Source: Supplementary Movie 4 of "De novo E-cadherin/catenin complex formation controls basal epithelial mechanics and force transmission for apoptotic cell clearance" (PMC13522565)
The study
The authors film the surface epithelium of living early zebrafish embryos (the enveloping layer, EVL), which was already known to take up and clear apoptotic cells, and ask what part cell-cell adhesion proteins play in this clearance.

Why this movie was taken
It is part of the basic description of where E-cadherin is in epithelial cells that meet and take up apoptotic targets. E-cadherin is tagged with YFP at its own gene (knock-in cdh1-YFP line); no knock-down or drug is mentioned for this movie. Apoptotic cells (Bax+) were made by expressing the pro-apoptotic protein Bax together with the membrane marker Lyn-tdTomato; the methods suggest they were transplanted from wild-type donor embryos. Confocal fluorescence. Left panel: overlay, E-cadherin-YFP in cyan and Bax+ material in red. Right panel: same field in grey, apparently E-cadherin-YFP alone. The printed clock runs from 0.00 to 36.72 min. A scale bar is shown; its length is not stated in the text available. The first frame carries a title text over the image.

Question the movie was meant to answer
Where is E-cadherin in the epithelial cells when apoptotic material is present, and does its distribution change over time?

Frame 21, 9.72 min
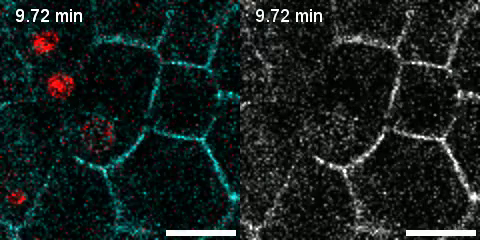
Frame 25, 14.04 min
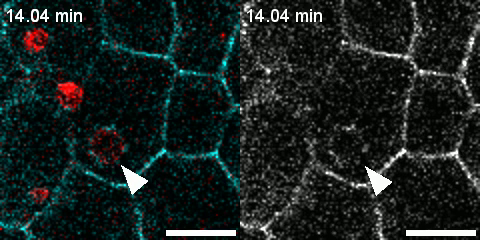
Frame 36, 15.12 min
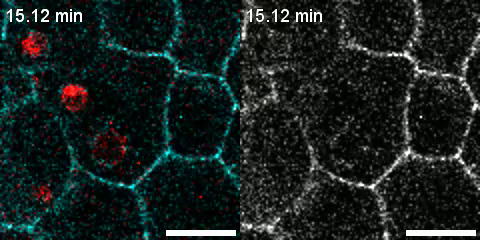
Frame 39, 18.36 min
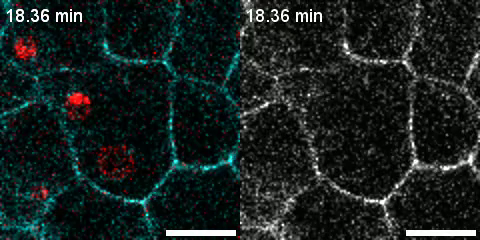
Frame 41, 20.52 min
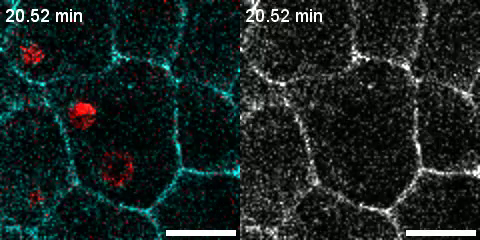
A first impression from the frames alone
E-cadherin ring around one corpse vanishes abruptly, long before the corpse changes. Frames: a patchy E-cadherin disc, then a ring, follows the third target's Lyn-tdTomato shell. It is clearest at 12.96-14.04 min, reduced to a few patches by 17.28, and at interior level by 18.36. Near-complete shells at 19.44, 28.08 and 35.64 min carry no E-cadherin, and corpse size stays about constant. Known: a phagosome starts as plasma membrane and is then remodelled by sorting and recycling. Inference: the epithelial cell removes its adhesion protein from the phagosome as an early, switch-like step, well before digestion. The uneven last phase, with a patch left on the side facing the small neighbour, hints at retrieval from discrete sites or a last point of contact with surface membrane. The title states transient enrichment, so the less expected parts are the abruptness, the patchiness and the delay before any corpse change.

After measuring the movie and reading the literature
Adhesion protein leaves new phagosome within minutes
When a surface cell of a zebrafish embryo swallows a dead cell, its adhesion protein E-cadherin coats the new phagosome for about ten minutes and is then lost within minutes while the swallowed body keeps its size, which the authors already report.

What could not be tested comes first. There is one image plane, no mark of phagosome closure, and no acidity or recycling marker, so how E-cadherin leaves is unknown here. Whether it leaves abruptly is also unsettled.

Epithelial cells on the surface of the early zebrafish embryo swallow dying cells. The membrane of a new phagosome comes from the cell surface, so it starts with surface proteins such as E-cadherin. The first reader saw an E-cadherin ring round one corpse vanish abruptly, long before the corpse changed.

The ring and its loss are real in that one event. I tracked the red corpse shell and compared E-cadherin on it with same-size rings nearby. The excess was 19-27 grey units at 10.8-14.0 min, 15-17 at 15.1-17.3 min, and 2.6 (SD 2.4) from 18.36 min on. Junctions, background and shell held steady, and shell diameter stayed near 9 um. Bleaching and rescaling do not explain this; a remnant out of plane could remain. Size is all the shell tells, so 'well before digestion' is inference.

Abruptness depends on the measurement. A narrow ring allows a step or a one-minute ramp and rejects 8-10 minutes when fitted from the peak. A wide ring prefers 5-6 minutes. Two earlier fits also disagreed. The last drop is large in all six versions, but it is a single interval. Bright patches moved, so a last contact facing the small neighbour is not supported. An already internal corpse was a poor negative control, with three high frames.

In the lipid-aggregate movie, the rim falls 50, 42, 30, 18, 13, 0.3 over about 7 min with the target unchanged. Loss is thus seen in two of two internalised targets, and graded in the second. In the cup movie a rim lasts to 42 min; internalisation is not shown there, so it neither repeats nor refutes the loss.

The best explanation is ordinary early phagosome remodelling. Donors were untagged wild type, so the signal belongs to the swallowing cell. Retrieval and breakdown cannot be told apart. Acid quenching is unlikely on background knowledge only.

The paper reports this. Its text and Supplementary Fig. 1C describe transient enrichment and show this same event with and without the ring. It says alpha-catenin is gradually depleted after a few minutes. Supplementary Fig. 4G shows lipid uptake without a loss series. Elsewhere, CED-1 recycling and early loss of PtdIns(4,5)P2 and MTM-1 are of the same kind. What is left is a rough time course from two targets. Fast z-stacks of many phagosomes, aligned to closure, would decide between ramp and switch.

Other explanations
1) Phagosome moves so that a polar E-cadherin patch is out of plane: shell diameter and brightness are constant, but there is no z. 0.1.
2) Acid quenching of YFP: a cytosolic tag and an acid-tolerant mLanYFP make it unlikely, but both points are background knowledge; my search found no source and no test was possible. 0.05.
3) Bleaching, focus drift, rescaling: junctions, background and null rings are flat. 0.03. Remaining 0.02: other.
Within true loss: breakdown in place rather than retrieval, not distinguishable, about 0.25; ring is a not-yet-closed cup and loss follows closure, compatible with the lasting cup rim in MOESM5, about 0.25 as the timing trigger.
Switch-like removal as a general rule: 0 of 1 repeat, and the lipid event is graded.

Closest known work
Nearest: PMC13522565 (source, opened): same event, same conclusion of transience. Left as new: only a rough time course from 1 apoptotic and 1 lipid event. PMC3656144 (opened, passages): states that CED-1 is recycled from phagosome to plasma membrane by retromer after internalisation, citing earlier work; same kind of event, other protein and animal. PMC6107108 (opened, passages): PtdIns(4,5)P2, MTM-1, TBC-10 and FLCN-1 leave nascent phagosomes early in C. elegans; no cadherin in the passages read. PMC7984381 (opened, passages): early phagotubules allow recycling of plasmalemmal components. PMC11996554 (opened, passages): CDH-3 cadherin in C. elegans phagosome closure; the passages read report no removal from the phagosome.

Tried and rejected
First script failed on a missing module. Peak picking could not follow the thin shell, so a ring template was used. My first report called the gradual reading better supported; the ring-width test and the a check fits weaken that, and it is lowered. Exponential decline fits worse than step or ramp in the versions tried. Sector test of a last patch facing the neighbour: no stable position. Target 2 as a negative control is weak. Searches for mLanYFP acid tolerance and for the knock-in line gave nothing usable. MOESM8 gave no test. Alpha-catenin was judged by eye only.

